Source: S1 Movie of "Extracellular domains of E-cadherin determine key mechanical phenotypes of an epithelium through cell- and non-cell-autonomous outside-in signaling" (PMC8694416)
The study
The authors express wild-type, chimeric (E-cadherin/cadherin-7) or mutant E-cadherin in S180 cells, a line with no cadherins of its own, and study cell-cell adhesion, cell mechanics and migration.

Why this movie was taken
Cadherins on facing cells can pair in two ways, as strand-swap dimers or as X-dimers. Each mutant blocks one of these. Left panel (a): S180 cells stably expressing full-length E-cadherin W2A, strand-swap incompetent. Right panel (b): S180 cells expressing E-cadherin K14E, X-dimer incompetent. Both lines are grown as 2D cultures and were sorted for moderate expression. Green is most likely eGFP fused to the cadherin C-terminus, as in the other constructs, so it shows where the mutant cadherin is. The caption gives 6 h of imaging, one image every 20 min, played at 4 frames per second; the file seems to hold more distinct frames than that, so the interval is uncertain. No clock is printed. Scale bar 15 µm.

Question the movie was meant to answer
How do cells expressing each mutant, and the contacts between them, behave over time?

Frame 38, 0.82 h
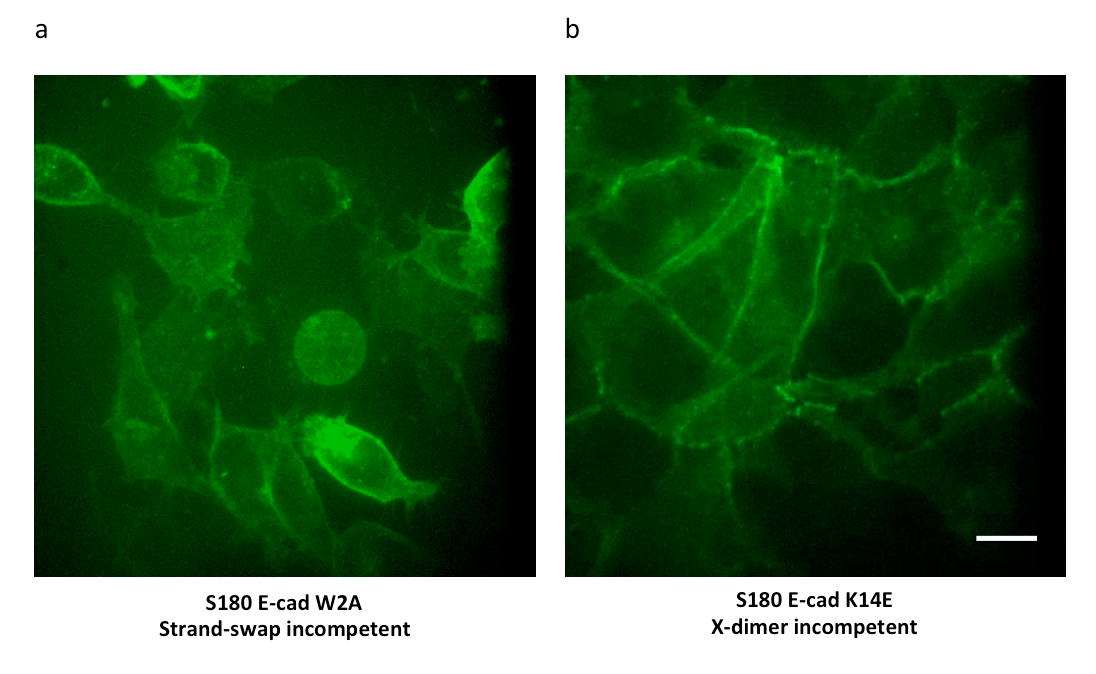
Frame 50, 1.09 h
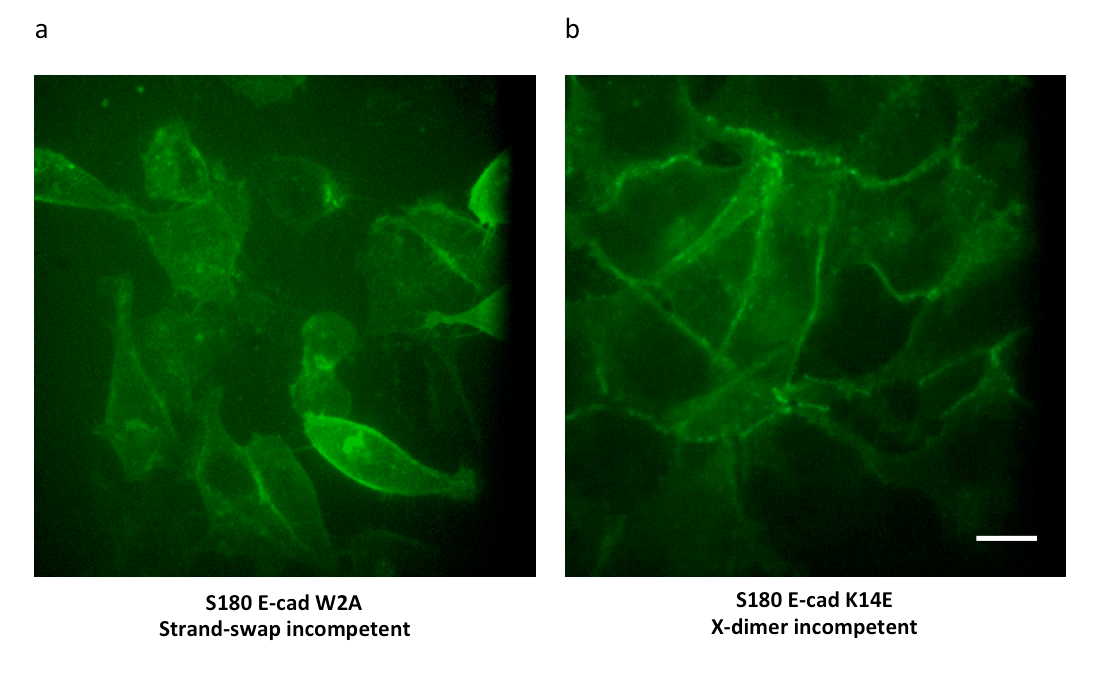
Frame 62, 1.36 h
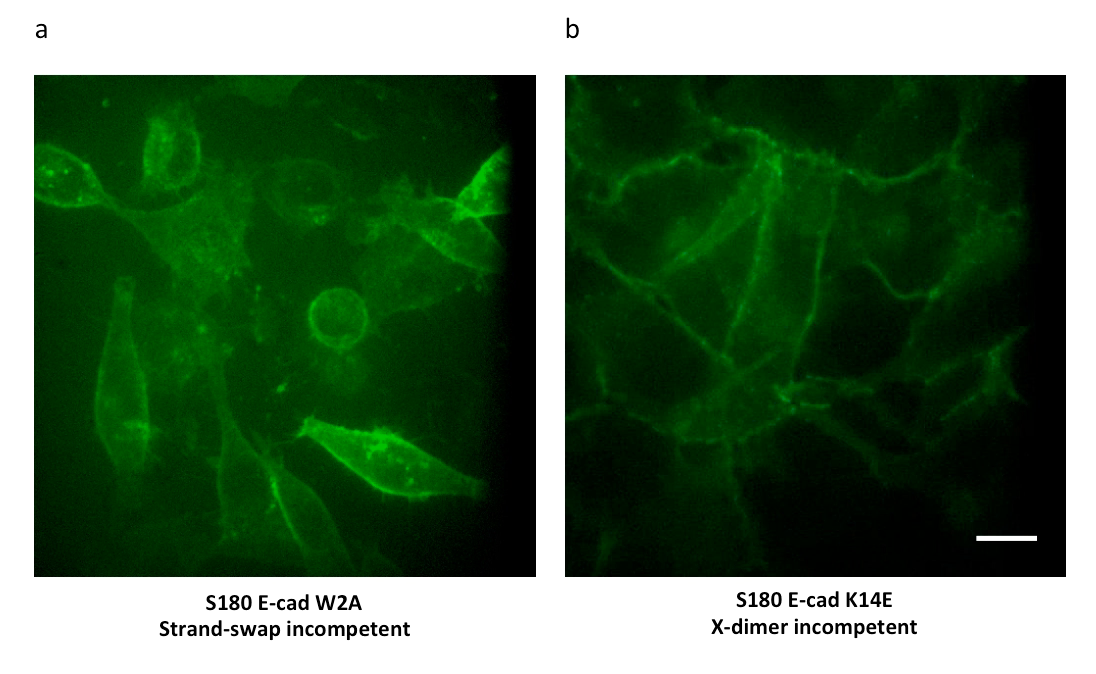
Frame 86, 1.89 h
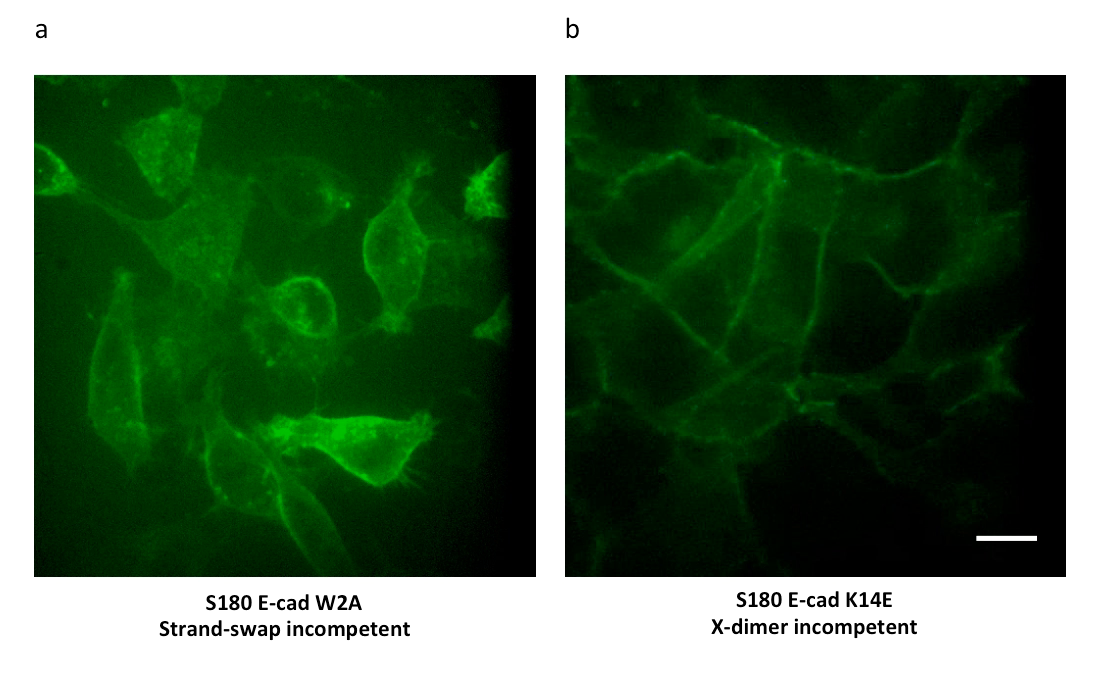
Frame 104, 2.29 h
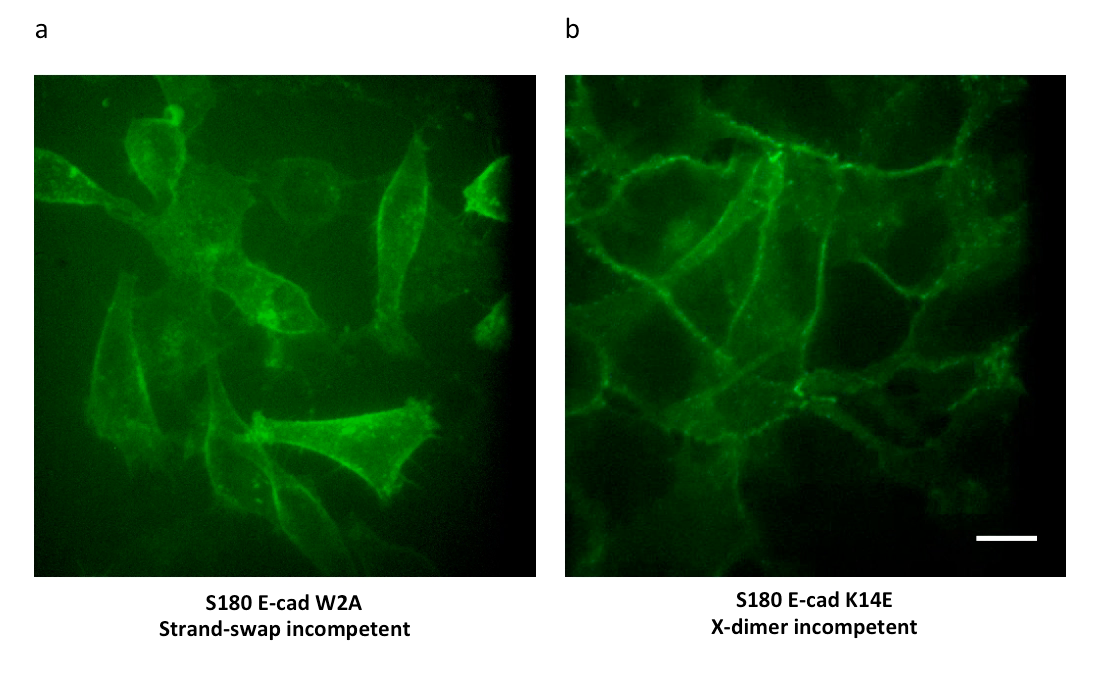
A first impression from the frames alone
The strongly expressing cell twice contacts the cluster, then withdraws or reverses its front. Seen: it carries a broad ruffled front against the cluster at 0.82 h and is smooth and withdrawn at 1.09 h. It returns with a ruffled front at about 1.9 h. By 2.2 h the broad spiky end is on the opposite side, and it leaves with a retracting tail by 2.69 h. Known: contact inhibition of locomotion involves loss of protrusion and repolarisation after contact and can depend on cadherin signalling. Inference: X-dimer contacts may be enough to trigger a repulsive, polarity-reversing response even though they cannot hold the cells. The movie would then show contact signalling as well as failed adhesion. Two episodes in one cell could also be chance polarity switching.

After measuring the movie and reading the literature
One weakly sticking cell changes direction once
A bright cell carrying a weakened adhesion protein touches its neighbours twice: the first time it does not back off, and the second time it reaches over them before leaving from its other end, so a single reversal is seen and the movie cannot show that contact caused it.

No test of cause was possible: the paper's movies contain no cadherin-free, double-mutant or sparse control collisions of this kind, and I have no turning rate for untouched cells. What follows concerns one cell, plus one comparison cell.

The first reader saw a bright cell expressing strand-swap-deficient E-cadherin (W2A) touch a cluster twice, recoil, then reverse, and suggested that weak X-dimer contacts trigger repulsion. The W2A panel has only 24 distinct images, so the story spans eight images and the supposed recoil lies between two consecutive ones.

Half of the observation holds. Ruffles do disappear after the first contact, between frames 38 and 50. The cell does not withdraw: its left tip is at x = 300, 301, 296 and 293 px in frames 38, 50, 62 and 74. The gap opened because the neighbour's edge moved back, and ruffles later returned on the same side.

The second episode is a real reversal. The ruffled end overlaps the cluster at frames 86-98. The opposite end turns spiky at 86 and broad by 98, and the left end becomes a tail that retracts from x = 240 to 295 px (frames 111-134). The contacting end extended 9-14 µm further meanwhile, instead of collapsing first as in classical contact inhibition (definition), though a brief collapse between images could be missed.

Looking for more collisions, I could follow one other front-on contact. That cell swerved and overlapped without reversing. So 1 of 3 front-on contacts, in two cells, led to departure from the opposite end.

Some facts favour contact inhibition. Ruffle loss and the new front coincide with contact. At frame 1 the cell faced away from an upper neighbour, and it turned only after losing that contact. A long later contact lay away from its front and tests nothing. I put ordinary switching with release of a weak contact at about 70%, contact inhibition of any cause at 25%, and the X-dimer-specific part of that at 3%. These are judgements.

The paper reports only that W2A cells form no stable junctions; the figures I opened show no W2A data. The nearest paper I opened finds that Schwann cells show many apparent repulsions even when contact inhibition is lost, and that their repulsion does not need trans-dimers. In neural crest, E-cadherin suppresses contact inhibition. Six searches found no W2A collision assay. The question is open, but this movie cannot answer it.

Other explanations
1. Contact inhibition of locomotion of any molecular cause: about 25%. For: ruffle loss after contact 1; opposite front and departure after contact 2; front away from the upper neighbour at f1; a swerve in the second cell. Against: no retreat after contact 1, ruffles return on the same side, overlap in contact 2 and in the second cell. A brief collapse between images would be missed.

2. CIL specifically through W2A X-dimers: about 3% (within rival 1). For: X-dimers remain possible in W2A. Against: nothing in the pixels ties the response to cadherin; no control exists.

3. Neighbour's edge moving, not the cell: shown for f38-f50; explains the 'withdrawal'.

4. Frame artefact, drift or splice: rejected; regular image steps and neighbours moving independently.

5. Mitotic rounding of the focal cell: f230 only, too late.

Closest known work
Nearest: PMC11052573 (opened, passages). Schwann cells make random protrusions and retractions giving many apparent repulsions even when CIL is lost; their N-cadherin-dependent CIL is independent of trans-homodimerisation. Same: apparent repulsion needs a free-cell control; repulsion separable from adhesion. Differs: N-cadherin, Schwann cells, scored statistically.

PMC4552721 (opened, passages): E-cadherin represses CIL in neural crest through p120/Rac1. Differs: no W2A in the passages read.

PMC7567069 (opened, passages): Cadherin3 extracellular deletion disrupts CIL, cell-autonomously through Rac1. Differs: truncation, Xenopus mesendoderm.

PMC3847041 (opened, passages): N-cadherin W2A and R14E junction dynamics and spheroids. Same mutant logic; junctions, not turning, in the passages read.

PMC3877381, PMC2913244 (abstracts only): cadherin-11 and N-cadherin in neural crest CIL.

Left as new: nothing established. An E-cadherin W2A/X-dimer collision assay was not found in 6 searches, but this movie does not supply one.

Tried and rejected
Global-threshold segmentation merged cells; an earlier script failed. Column-normalised segmentation gave usable left tips, but not right-end widths or contact-frame outlines. Automatic edges in row profiles were unusable where the neighbour exceeds threshold. S7 7777E cells too small and crowded to score polarity. Looked for more W2A collisions: one further front-on contact could be followed; at f206-f219 the focal cell again touches a rounded cell, but it rounds up itself at f230, so this was not scored. My earlier use of the f2-f14 switch and the f147-f182 contact as evidence against CIL was dropped: both are ambiguous.

